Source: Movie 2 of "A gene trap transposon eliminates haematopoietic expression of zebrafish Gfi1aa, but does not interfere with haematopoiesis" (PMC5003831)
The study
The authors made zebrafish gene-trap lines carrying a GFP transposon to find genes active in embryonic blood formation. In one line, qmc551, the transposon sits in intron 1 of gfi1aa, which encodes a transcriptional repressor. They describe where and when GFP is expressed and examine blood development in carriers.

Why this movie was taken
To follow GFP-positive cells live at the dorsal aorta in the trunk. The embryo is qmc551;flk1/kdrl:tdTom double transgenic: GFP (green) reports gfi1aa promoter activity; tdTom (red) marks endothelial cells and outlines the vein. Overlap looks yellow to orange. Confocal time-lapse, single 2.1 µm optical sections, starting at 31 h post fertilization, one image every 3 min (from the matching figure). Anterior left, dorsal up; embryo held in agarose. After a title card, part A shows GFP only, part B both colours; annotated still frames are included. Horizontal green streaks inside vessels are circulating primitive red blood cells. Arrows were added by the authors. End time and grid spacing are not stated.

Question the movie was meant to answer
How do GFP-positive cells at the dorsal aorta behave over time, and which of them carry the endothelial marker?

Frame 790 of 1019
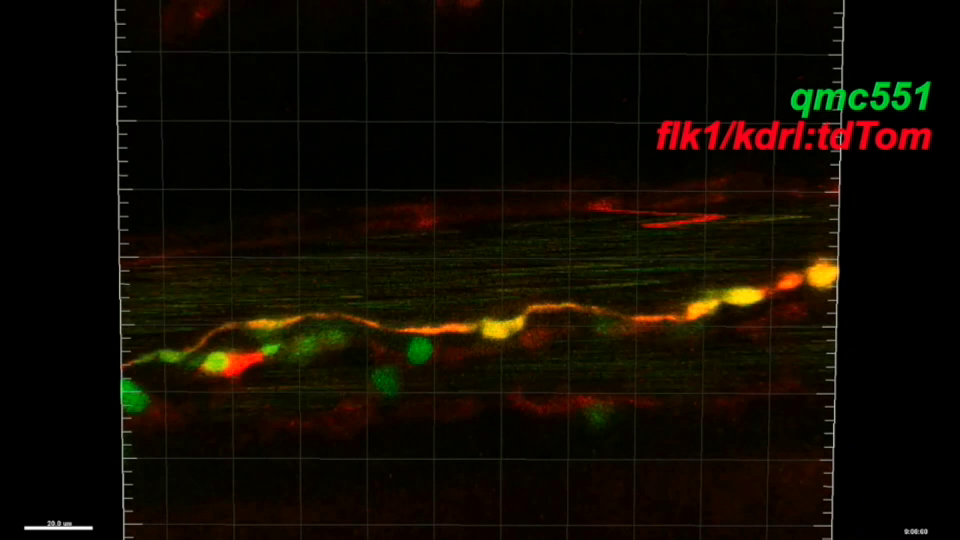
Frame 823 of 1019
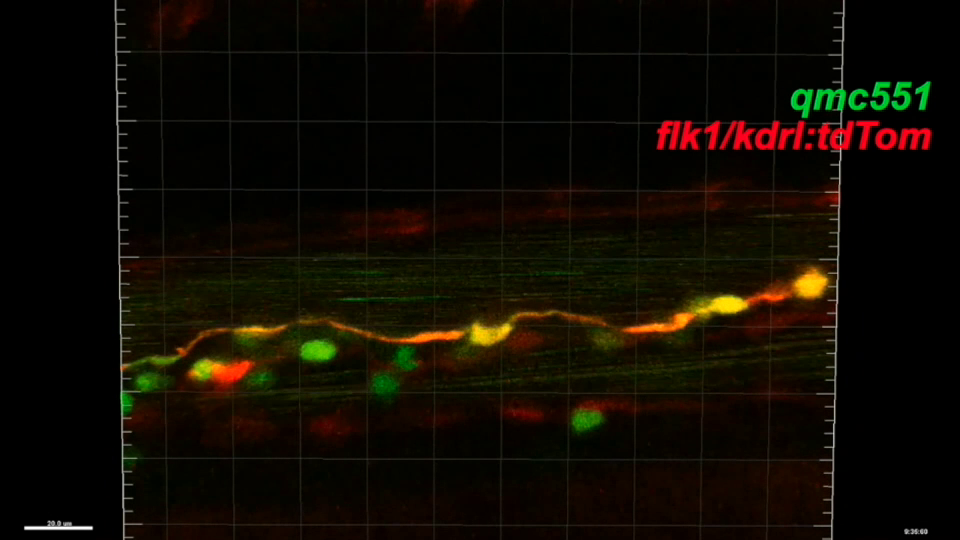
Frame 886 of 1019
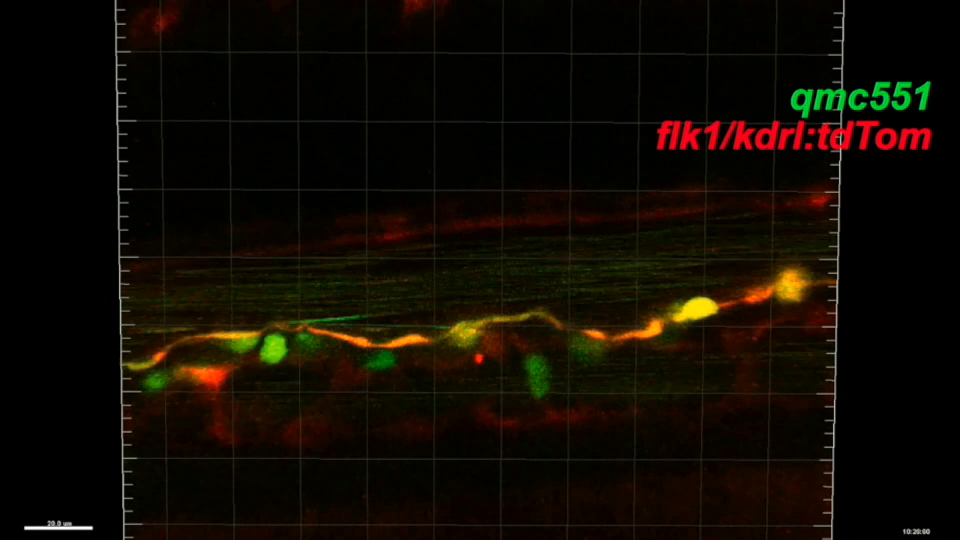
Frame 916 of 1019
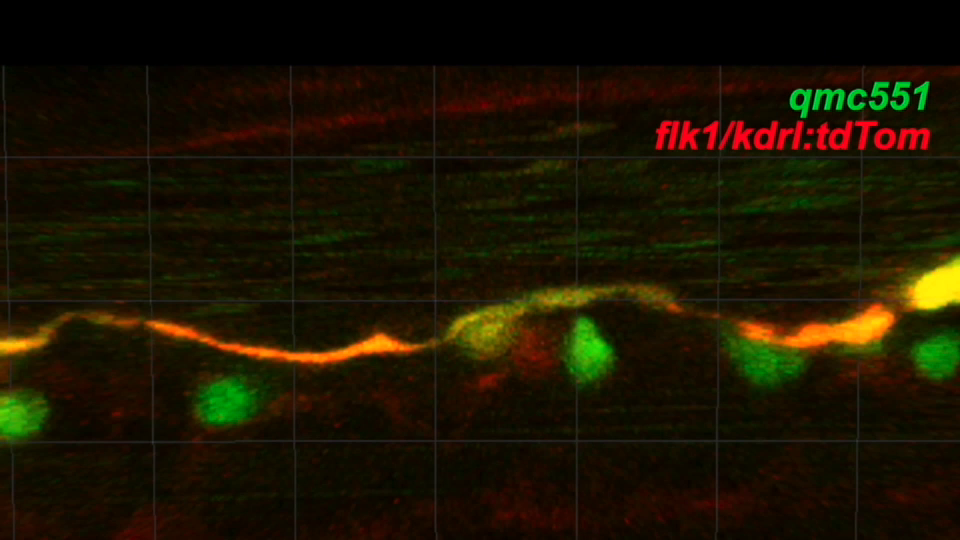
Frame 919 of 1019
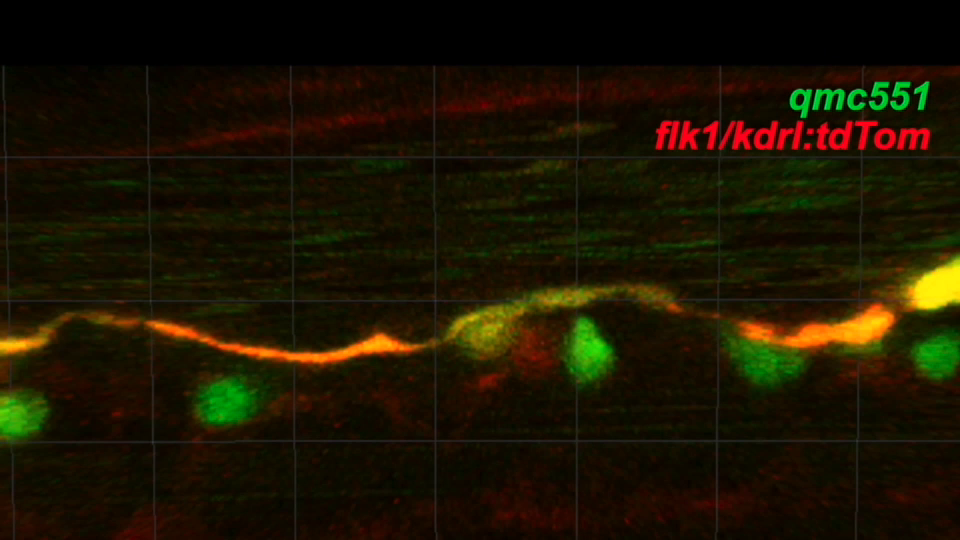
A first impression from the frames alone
A migrating GFP-positive, tdTomato-poor cell reaches a tdTomato-only punctum, which is no longer a compact bright spot in the last image. Seen: a small, sharp tdTomato-only punctum is present by frame 838 posterior to the marked cell and persists at 867, 886 and 896. Over the same period the cell lodged ventral to the vein elongates (867), moves dorsally (886) and arrives close by (896). In the enlarged image at 916 the cell lies against the arch, and only a dimmer tdTomato patch remains near the punctum's expected place. Known: embryonic macrophages and neutrophils crawl through tissue, and macrophages clear cell debris. Inference: endothelial debris shed near a bending cell may attract a primitive myeloid cell that then removes it. The notes treat the crossing and the fragment separately; their order in time and place suggests a link. Coincidence or the punctum leaving the thin section are real alternatives.

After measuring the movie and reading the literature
Migrating blood cell passes, never reaches, red speck
A green blood-forming cell moved up towards the aorta near a tiny red endothelial speck, but in no image did they touch, and the speck faded while the gap was widening, so the film gives no evidence that the cell came to clear debris.

First, what failed or could not be tested. The claimed meeting came out negative: contact in 0 of 22 images. Neighbouring z-planes, phagocyte markers and an apoptosis marker are not available, so the cell's identity, the nature of the punctum and the reason it fades are untested. This is one cell and one punctum in one embryo. The picture of Fig. S2D-G could not be opened.

The ingredients are real. A sharp tdTomato-only punctum is absent at frame 833, present at 837 and followed to 913, 63 minutes by the time stamps. A GFP-positive, tdTomato-poor cell beneath the vein floor deforms at 825-829, stretches at 861-865 and lies under the aortic arch from 899.

They do not meet. The cell's edge was at least 7.2 um from the punctum in all 22 images. The centres closed from 24.1 to 12.4 um, opened to 18.9 um when the punctum itself jumped anteriorly, closed to 11.7 um and ended 15.2 um apart. The punctum stayed saturated with the cell parked nearby and faded at 909-913 as the gap widened. It remains in the final still as a dim smear. The larger red patch, easily taken for its remnant, predates it. The cell holds no compact red inclusion. The reader's frames skipped the images between 896 and 916 that show this.

Attraction without clearance is harder to exclude. Distance fell overall, and the fastest step pointed within 7 degrees of the punctum. Yet the cell deformed before the punctum entered the section. Over seven large steps the heading fitted the arch apex (0.82) better than the punctum (0.71), though the punctum better than straight dorsal (0.54). New green tracks below the aorta appeared about four per hour both before (16) and during (4) its presence, a rough count. In the same recording the authors mark another cell going from below to above the vein earlier, without such a punctum. The paper describes cells moving through the mesenchyme and round the vein. An ordinary reported migration is the best account of the crossing (inference).

The punctum may be an endothelial fragment, a process tip or cargo of an unlabelled phagocyte. Leaving the section is the simplest account of its fading (inference). Macrophages taking material from blood stem cells are known in zebrafish caudal tissue at later stages, with contact and uptake shown (PMC9524573); neither is seen here. I judge it coincidence, about 80%, and of low interest.

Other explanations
Rivals concern either the link (A) or the nature of the punctum (B-D); B-D can coexist with the preferred reading.
A. Clearance by this cell: about 3%; 0 of 22 images with contact and no inclusion; contact out of plane is untested. Recruitment without clearance: about 8%; distance fell overall and one step pointed at it, but deformation came first, arrivals were not enriched and heading is better to the arch. The punctum could have existed out of plane earlier, so order is not decisive. Myeloid identity is untested: the paper's marker data are for 6 dpf heads.
B. Punctum carried inside an unlabelled phagocyte: about 15%. For: compact and abrupt 9-10 um displacement in 6 min. Against: no carrier is visible.
C. Tip of the adjoining tdTomato cell rather than free debris: about 30%. For: appears at that cell's edge, elongated at 841-869. Against: later a separate round spot.
D. Autofluorescent or other speck: about 5%; persistence over 22 images rules out single-image noise, not autofluorescence.

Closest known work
PMC5003831 (source; opened): same kind of migration round the vein. PMC9524573 (opened in passages): zebrafish macrophages contact, nibble or engulf blood stem cells in the caudal haematopoietic tissue, at 56-106 hpf, shown with markers and uptake; here an earlier stage, the aorta, no contact, no marker. PMC11136496 (opened in passages by keyword): emergence from the aortic floor; passages found did not describe such a fragment. PMC6105311 and PMC8085226: abstract openings only. Left as new: nothing established; one moving red speck of unknown nature.

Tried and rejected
Repeated frames: most files repeat an image, so changed images only were measured. Detector for isolated red puncta in Movies 2B, 3A, 6A: finds the known punctum but many hits are vessel pieces, so no punctum rate is claimed. Drift: two estimates differ (about -21,17 px against -9,2 px), so motion relative to tissue is approximate; cell-punctum distances do not depend on it. Red in the cell as uptake: late rise to R about 60-68 is diffuse, with rising green, beside the bright wall. Arrival count: automatic, includes cells entering the plane, broken tracks and some identity switches, and the track of this cell starts at 795, so it counts before the punctum; a rough control only. Heading to the final site (0.83) is circular and not used. The idea that this is the circled cell of Movie 3B: not supported, as that cell is arrowed above the vein at its frame 641, but it was not tracked to the end.

